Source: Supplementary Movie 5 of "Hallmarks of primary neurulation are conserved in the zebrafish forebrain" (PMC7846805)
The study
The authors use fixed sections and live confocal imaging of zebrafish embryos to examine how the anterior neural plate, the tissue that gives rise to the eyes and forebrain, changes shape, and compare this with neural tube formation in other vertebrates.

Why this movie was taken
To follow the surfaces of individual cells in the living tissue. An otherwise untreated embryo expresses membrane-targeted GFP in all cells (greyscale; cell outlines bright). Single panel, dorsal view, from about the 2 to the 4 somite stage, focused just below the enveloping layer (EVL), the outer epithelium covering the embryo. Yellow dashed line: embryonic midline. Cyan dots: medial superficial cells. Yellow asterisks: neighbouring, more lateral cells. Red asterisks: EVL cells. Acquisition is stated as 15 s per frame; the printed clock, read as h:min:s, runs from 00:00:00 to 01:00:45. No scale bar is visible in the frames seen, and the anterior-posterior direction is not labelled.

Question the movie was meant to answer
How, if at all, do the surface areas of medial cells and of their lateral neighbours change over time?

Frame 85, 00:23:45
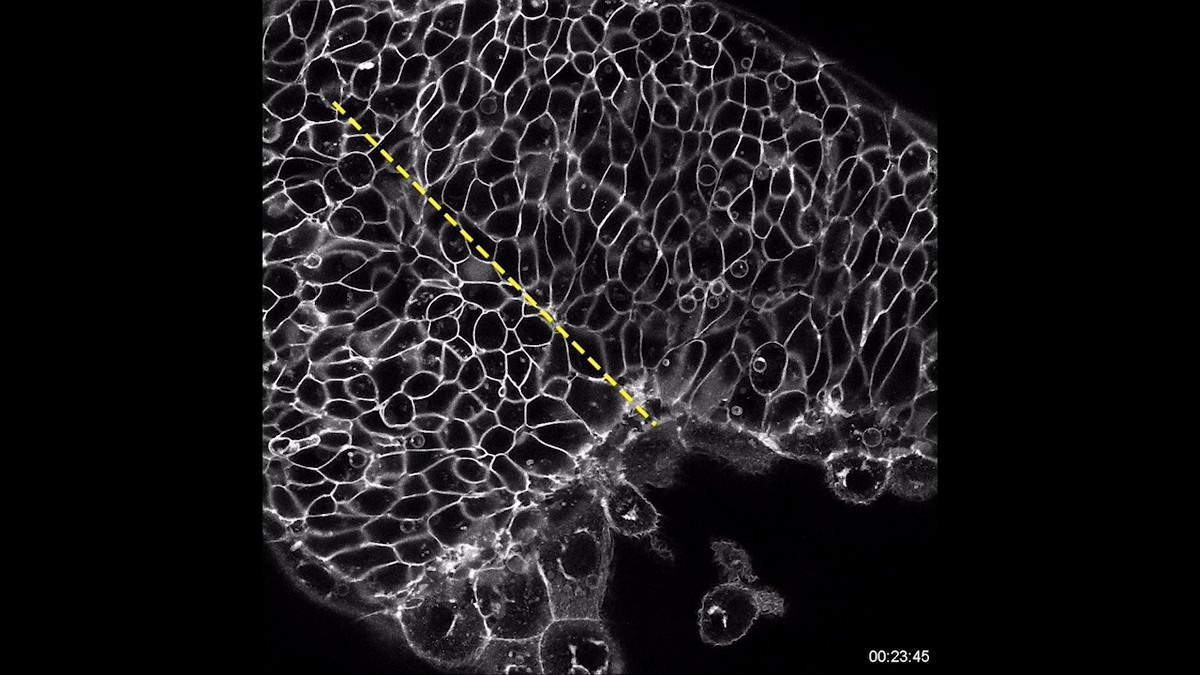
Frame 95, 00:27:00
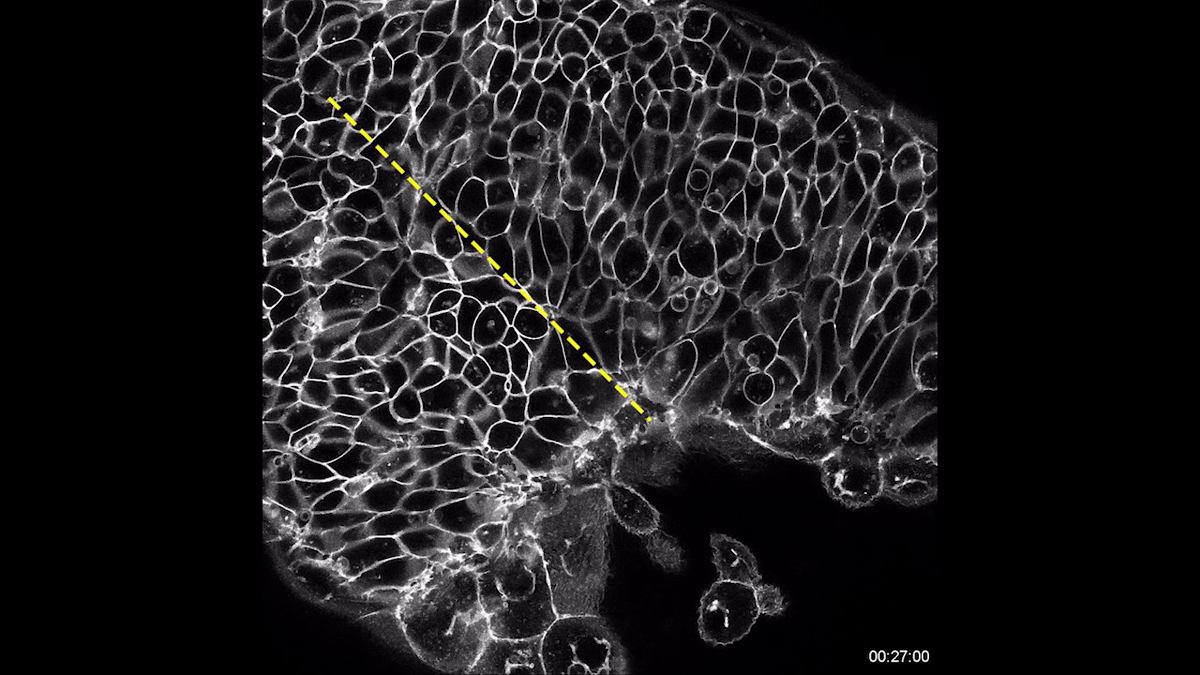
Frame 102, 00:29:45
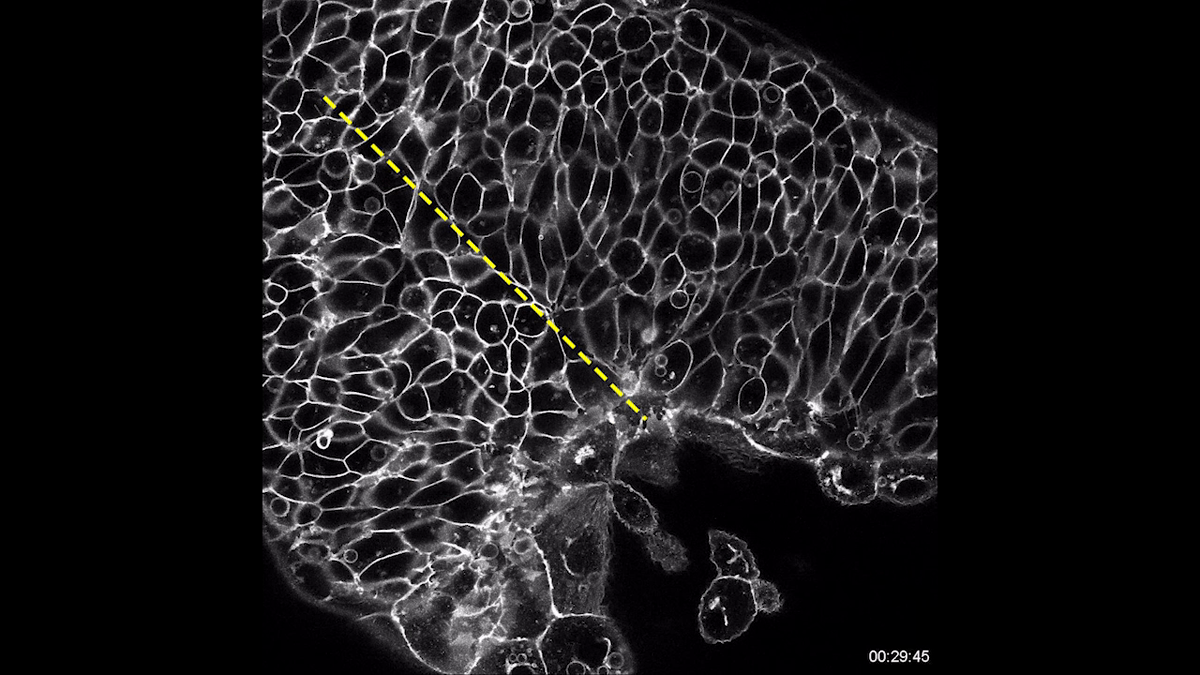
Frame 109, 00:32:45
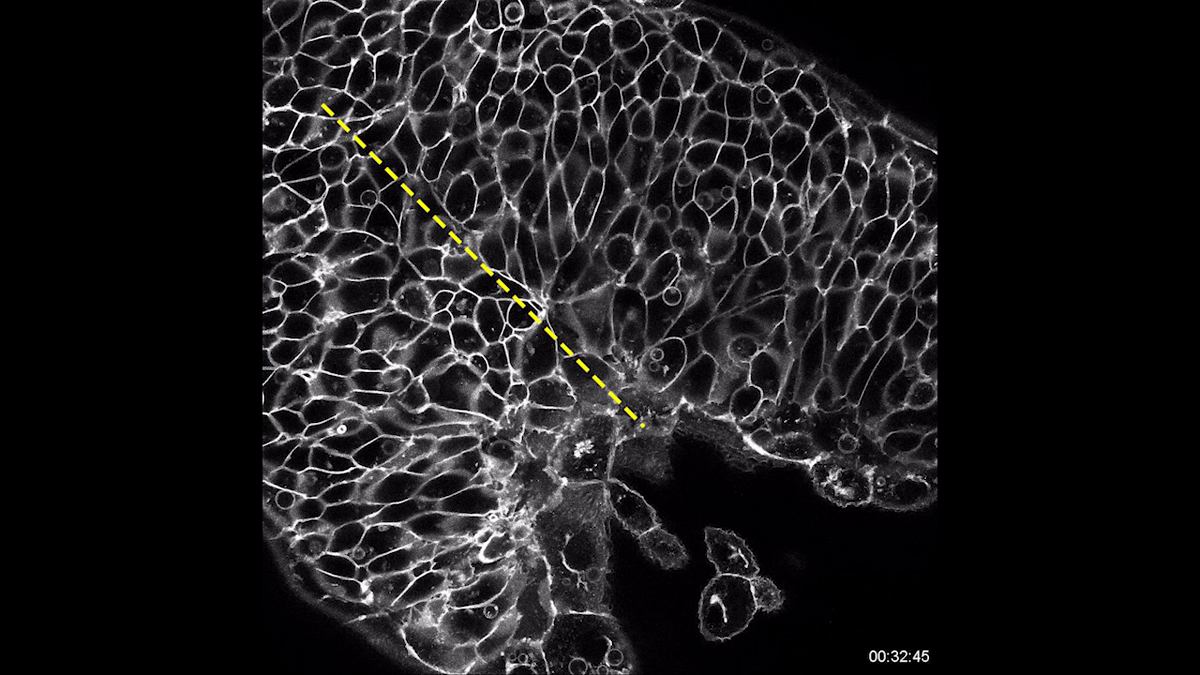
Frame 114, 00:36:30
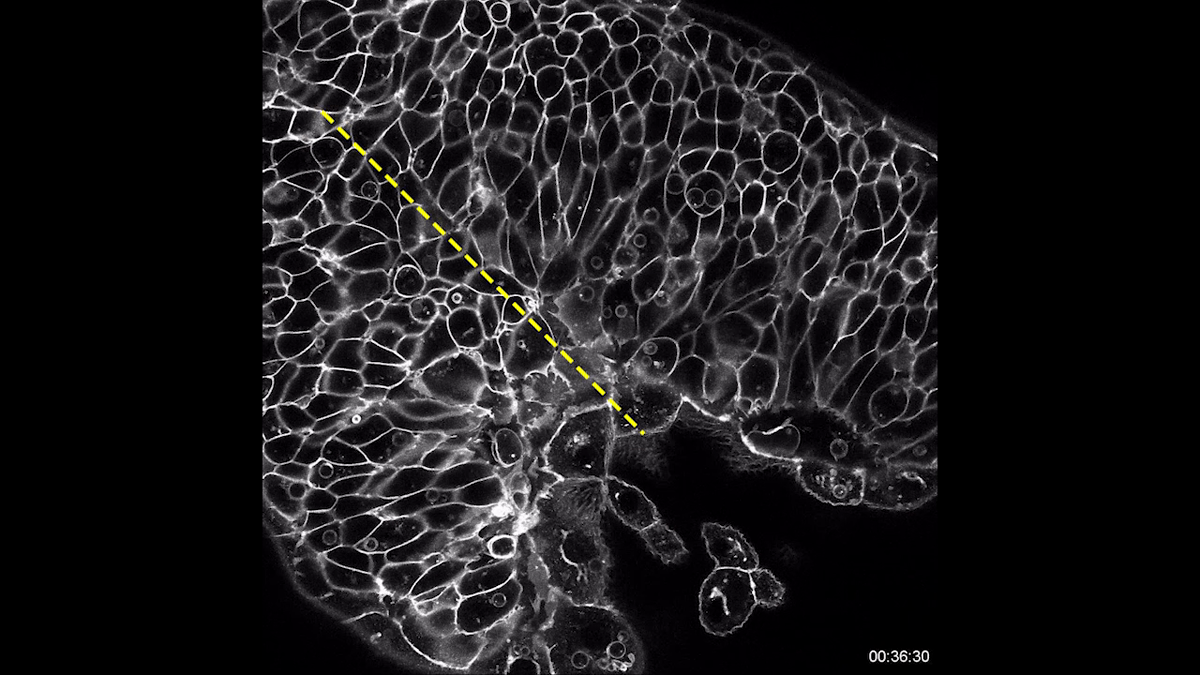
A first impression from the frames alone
EVL cells move into the midline space and crowd into a tapered file. Seen: early on, EVL profiles are scattered, rounded domes outside the plate near the notch. From about 23:45 large textured cells enter beside the neural tissue. By 48:30 to 01:00:45 several EVL cells lie between the neural halves, some drawn out along the midline, with a compact row of rounded EVL profiles continuing past the notch. Inference: the outer epithelium follows the groove and its cells are squeezed sideways as the halves converge, so the EVL may be mechanically coupled to neural folding rather than a passive lid. A section moving shallower or deeper would change how many EVL cells appear, but outer cells flanked on both sides by neural cells suggest a real groove.

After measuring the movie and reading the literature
Outer skin layer dips into forming brain groove
As the two halves of the fish forebrain fold together, the outer skin layer dips into the groove between them, as the authors already report; the "crowded" row of skin cells behind the notch is mostly cells already there coming further into the optical slice, with perhaps some sideways narrowing.

What cannot be tested comes first: this movie is one thin slice with no depth record, and no movie perturbs the EVL, the thin epithelium covering the embryo. Neither its depth here nor its causal role in folding can be shown.

The first reader proposed that EVL cells enter the midline space and crowd into a tapered file, implying mechanical coupling. The first half holds. EVL cells, and later a dark groove, replace neural cells from the notch forward, the front moving from about 60-80 pixels ahead of a fixed point at 29:45 to about 280 by 45:30 (by eye). Neural cells flank it and the space between them falls from about 250 to 125 pixels, without jumps. The geometry comes from another embryo: in one of two cross-sectional movies a labelled surface layer sinks into the groove, bridges it and returns flat; the other is consistent. Empty areas change in opposite directions after 23:45, against a pure refocus, but both grew earlier, so this is only supportive. Playback exaggerates late speed because frames become sparser (a check and the printed clock).

The crowding is less clear. Row members start as textured patches and become enlarging rings, as expected when a slice passes deeper into bulging cells. Only one of three reliable centre pairs shortens by more than 10%, and one of four cells is narrower across the midline at the end. Against this, a fit to seven tracked landmarks gives 0.72 across the midline and 1.06 along it, below one across in all seven leave-one-out fits, though from 0.40 to 0.88, with one bad landmark and an unchanged junction pair. So the row fills in largely in place, probably with some narrowing; whether the folds push it is untested.

The source paper states the central point about this very movie: the EVL comes into focus behind the constricting cells because it is drawn inward. Fig. 6 outlines the dip and stars midline EVL cells, Fig. 5 holds stills of the cross-section, and Fig. 7 measures only neural cells. The Discussion calls the interaction reciprocal; in review, removing the EVL was lethal. The nearest outside paper describes periderm bridging the groove, flat in wild type and rounded without vangl2; in hindbrain the EVL is reported stationary.

What remains new is small: possible EVL narrowing and doming over a normal groove, in one embryo. Cross-sections with an EVL reporter would decide it.

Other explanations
1) Only focal drift or stage sinking (about 5%). For: single slice; both voids grow over f21-85; patch-to-ring changes. Against: groove in cross-section, neural flanks, opposite void changes after f85. Tilt could contribute.
2) EVL cells actively migrate and crowd into the midline (about 5%). For: the front advances. Against: row cells appear in place with most centre pairs little changed, 1 of 3 shortened; hindbrain EVL described as stationary (PMC12509490), another region.
3) Converging folds narrow the EVL across the midline, as a contribution on top of the main explanation (about 50%). For: landmark stretch below 1 in 7 of 7 leave-one-out fits; cell A 69 to 58 px; A-C across-midline 37 to 32. Against: 3 of 4 cells end wider, ABC-Dtop unchanged, D elongated from f102, fit range 0.40-0.88. Cause (push from folds) untested.
4) Dead or shed cells (about 3%). Against: profiles persist and share junctions with the sheet.

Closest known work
PMC7846805 (source; relevant passages opened): same EVL dip in this same movie and the same coupling idea, including reciprocity. Left over: EVL cell width and the row, unmeasured there. 
PMC10659374 (opened passages): nearest outside paper. Periderm bridges the forebrain groove as folds rise and fuse; wild-type cells flat, vangl2-deficient ones rounded and protruding. Same tissue; cross-section and mutants. Differs: rounded profiles here are in an untreated embryo, but one dorsal slice cannot tell doming from tilt. 
PMC12509490 (opened passages): hindbrain; plate and EVL in close contact, EVL stationary, extra space at midline, EVL proposed to confine the plate. Differs: other region, no inward EVL dip in the passages read. 
PMC3898423 (searched inside for EVL, enveloping, groove: no match).

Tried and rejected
Seeded watershed of EVL profiles failed; replaced by polar contour tracing, which is poor for B throughout, A at f74-85 and D/E at f148, so B-E spacing, used earlier, is dropped. Landmark tracking was added as a second test; one of seven landmarks (DE) is unreliable, and the result partly went against my first view that squeezing was weak. Void area was demoted from a rejection of refocus to weak support, because it agrees with a uniform shift before f85 and is confounded by fold convergence. The authors' dashed line moves by up to about 40 px, so fixed points were used.

